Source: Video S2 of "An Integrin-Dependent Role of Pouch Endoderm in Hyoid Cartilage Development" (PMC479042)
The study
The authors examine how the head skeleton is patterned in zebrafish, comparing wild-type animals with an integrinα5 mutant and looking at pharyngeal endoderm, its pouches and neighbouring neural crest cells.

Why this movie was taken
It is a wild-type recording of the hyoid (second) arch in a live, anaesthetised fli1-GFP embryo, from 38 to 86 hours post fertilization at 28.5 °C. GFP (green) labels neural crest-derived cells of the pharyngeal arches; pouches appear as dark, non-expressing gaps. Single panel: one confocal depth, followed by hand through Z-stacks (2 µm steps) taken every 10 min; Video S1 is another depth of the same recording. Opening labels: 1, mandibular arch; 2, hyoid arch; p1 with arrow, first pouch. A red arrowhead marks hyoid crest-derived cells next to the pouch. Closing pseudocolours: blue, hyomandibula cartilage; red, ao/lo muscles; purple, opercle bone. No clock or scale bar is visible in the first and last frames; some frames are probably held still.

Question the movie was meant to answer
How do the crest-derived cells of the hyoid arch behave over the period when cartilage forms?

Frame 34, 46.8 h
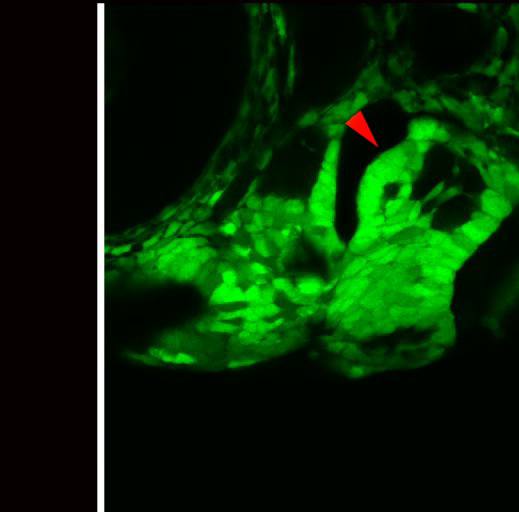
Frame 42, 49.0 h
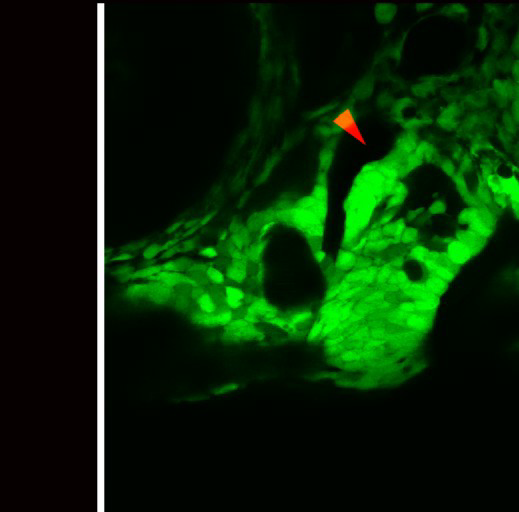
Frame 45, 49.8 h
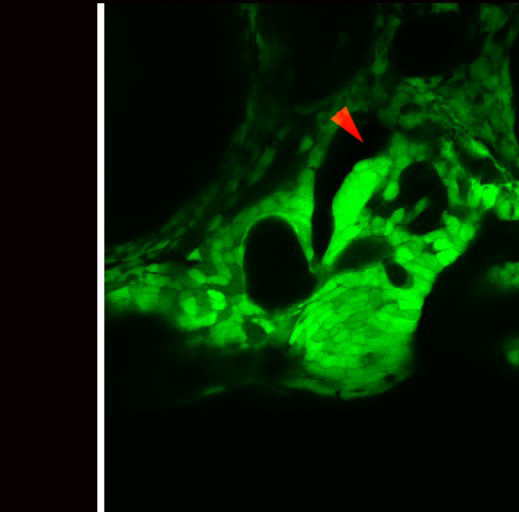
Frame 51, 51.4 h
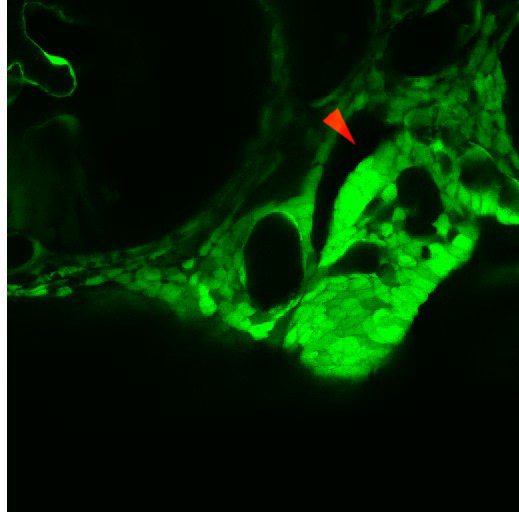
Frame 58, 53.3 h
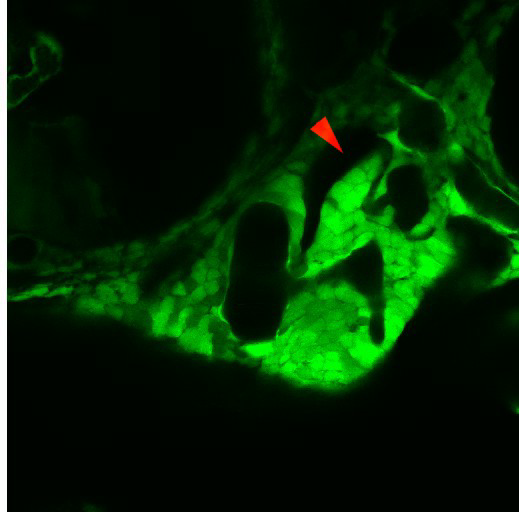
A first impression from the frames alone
The opening in the hyomandibula may be a gap kept from the start, with two crest populations closing around it. Seen: a GFP-negative area lies behind the pouch-side band from the first frames. Slits separate the strip from the tissue behind it at about 52-64 h. From about 72 h a GFP-poor gap lies between the dim strip and the bright field, and the overlay places it inside the hyomandibula with a thin bridge of cells on its posterior side. Known: the zebrafish hyomandibula has a facial nerve foramen. Inference: two condensations may meet around pre-existing non-crest tissue, so the hole would not be cut later from solid cartilage. Changes of focal depth (about 65-69 h) break the continuity, so the early and late gaps may not be the same.

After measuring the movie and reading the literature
Does the jaw-support cartilage keep an early hole?
In one zebrafish, unlabelled gaps lie between two groups of cells that build a cartilage, both early and late, but the optical plane is not constant in between and the movie cannot show that the nerve hole is an early gap that never closed.

The tests that would settle this (Z-stacks, nerve, muscle and cartilage markers, separate labelling of the two populations) cannot be run on this file. It shows one wild-type fish, and continuity of one gap was seen in 0 of 1.

The hyomandibula is a cartilage plate pierced by the facial nerve. The first reader suggested that its opening is an early gap between two crest populations that never fills. The gaps are real, but three things have been joined. A large, very dark hole lies behind the pouch-side strip until about frame 101. A thin slit with dim elongated cells separates strip from polygonal field at frames 42-101. A late gap opens at the strip-field junction from about frame 126-131, with bright spindle cells above and a dim oval below, inside the coloured hyomandibula. Fig 7L's circle, transferred approximately, falls at the edge of the oval.

Between them the evidence breaks. The large hole clouds over at frames 102-104, and strip and field abut at frames 110-122. This is not proof of closure. In one frame, 132, the gap nearly vanishes while the neighbouring tissue stays bright, which suggests a change of plane. That inference is limited: frame 132 matches frames 125, 130 and 133 as well as it matches 121-123, its motion-corrected change is only 2.7 times the median, and none was flagged at 102-104. Certain jumps occur earlier, at frames 57-58 and 60-61.

The gaps need not be one tissue. Video S1, the same fish at another depth, has bright-rimmed profiles nearby, early and late, suggesting a vessel. The paper's scheme puts two muscles beside the foramen, yet the oval is two to three times brighter than labelled muscle and about as bright as the strip. In the mutant, the dark area behind the remaining cartilage reaches the ao/lo region, so dark gaps here need not be foramina. What fills each gap is untested.

The supplied times are also off: held frames put the 'about 72 h' gap near 70.5 h.

The supported part is already in the source. Fig 5L places the foramen at the boundary of anterior and posterior hyomandibula, and Fig 8B draws mesoderm between their precursors at 38 hpf. The text says nerve VII passes through it. Later work ties the foramen to the anterior plate, and a 2022 paper cited there, which I have not read, may answer the question directly. What remains is a plausible idea, best placed in the narrow slit, that needs the original Z-stacks.

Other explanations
These overlap, because different gaps can have different causes.

1. One gap persists and the two populations close around it (the reader's idea). For: gaps at the boundary early and late; frame 132 suggests that one disappearance was a matter of depth. Against: early and late gaps differ in place and form; strip and field abut at frames 110-122 in that plane; no sudden plane jump was flagged where A clouds over. About 20% for some gap persisting at another depth; less for A itself being the foramen.

2. The late oval is muscle (do or ah) or other GFP-poor tissue overlapping the HM plate. For: Fig 2Q' draws do and ah against aHM beside the foramen; the interior is dim, not empty. Against: it is two to three times brighter than ao/lo muscle in the same frames; the authors' circle falls at its edge. About 25%.

3. Vessel. For: bright rim in S1 early and late, bright spindle cells in C; fli1 also labels endothelium (established knowledge). Against: S1 and S2 could not be registered, so the match is approximate. About 40% for A after frame 58 and the upper part of C; it does not explain the lower oval.

4. Hole opened later in joined tissue. For: abutting tissue before about 70 h in the followed plane. Against: the plane is not constant, and no cells were seen dying or parting, though this was not measured. About 15%.

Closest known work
Nearest opened: PMC479042 (source, opened in part): same movie, same two populations, foramen at their junction; does not say how the hole arises. Left as new: only the description that the early and late gaps are separate in this plane.

PMC11919851 (Pax1a, 2025; opened by keyword): HM plate divided into anterior and posterior parts by the foramen; weak pax1a mutants keep the foramen with a single-layered anterior part, severe ones lack both. No live origin of the hole seen in the passages read. It cites Iwasaki, Kawakami and Wada 2022 (Dev Biol 489:134) on hyomandibular remodelling and facial nerve positioning; from its title the likeliest direct answer, but search did not return it and I have not read it.

PMC4825933 (2016, opened by keyword): live fli1a:EGFP;sox10:DsRed imaging shows HM differentiating last, about 65 hpf; prrx1a/b double mutants lack the foramen. The passages read do not trace the early gap.

PMC9664155 (osteoclasts, 2022, opened by keyword): osteoclasts shape the hyomandibular foramen from about 15 dpf; later, and in bone.

PMC3698193, PMC4207671 and PMC7891931 (opened by keyword): no foramen account found.

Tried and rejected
Automatic registration of S1 to S2 gave purely vertical shifts of 12-31 px that varied with time, with unregistered correlations of 0.58-0.71; not used, so overlays are unregistered. Thresholded hole area finds A but misses the dimmer gap C, so zero late area is no evidence of absence. The minimum-to-strip ratio is confounded by strip dimming. The motion-corrected residual did not flag 102-104, although raw difference rises at 103-104 (14.0 versus about 6). Matching S2 frames to S1 frames by correlation gave no firm depth match (best 0.73). The supplied clock was rejected. Intensity did not identify the tissue in the gap. Position of A relative to C was judged by eye only.

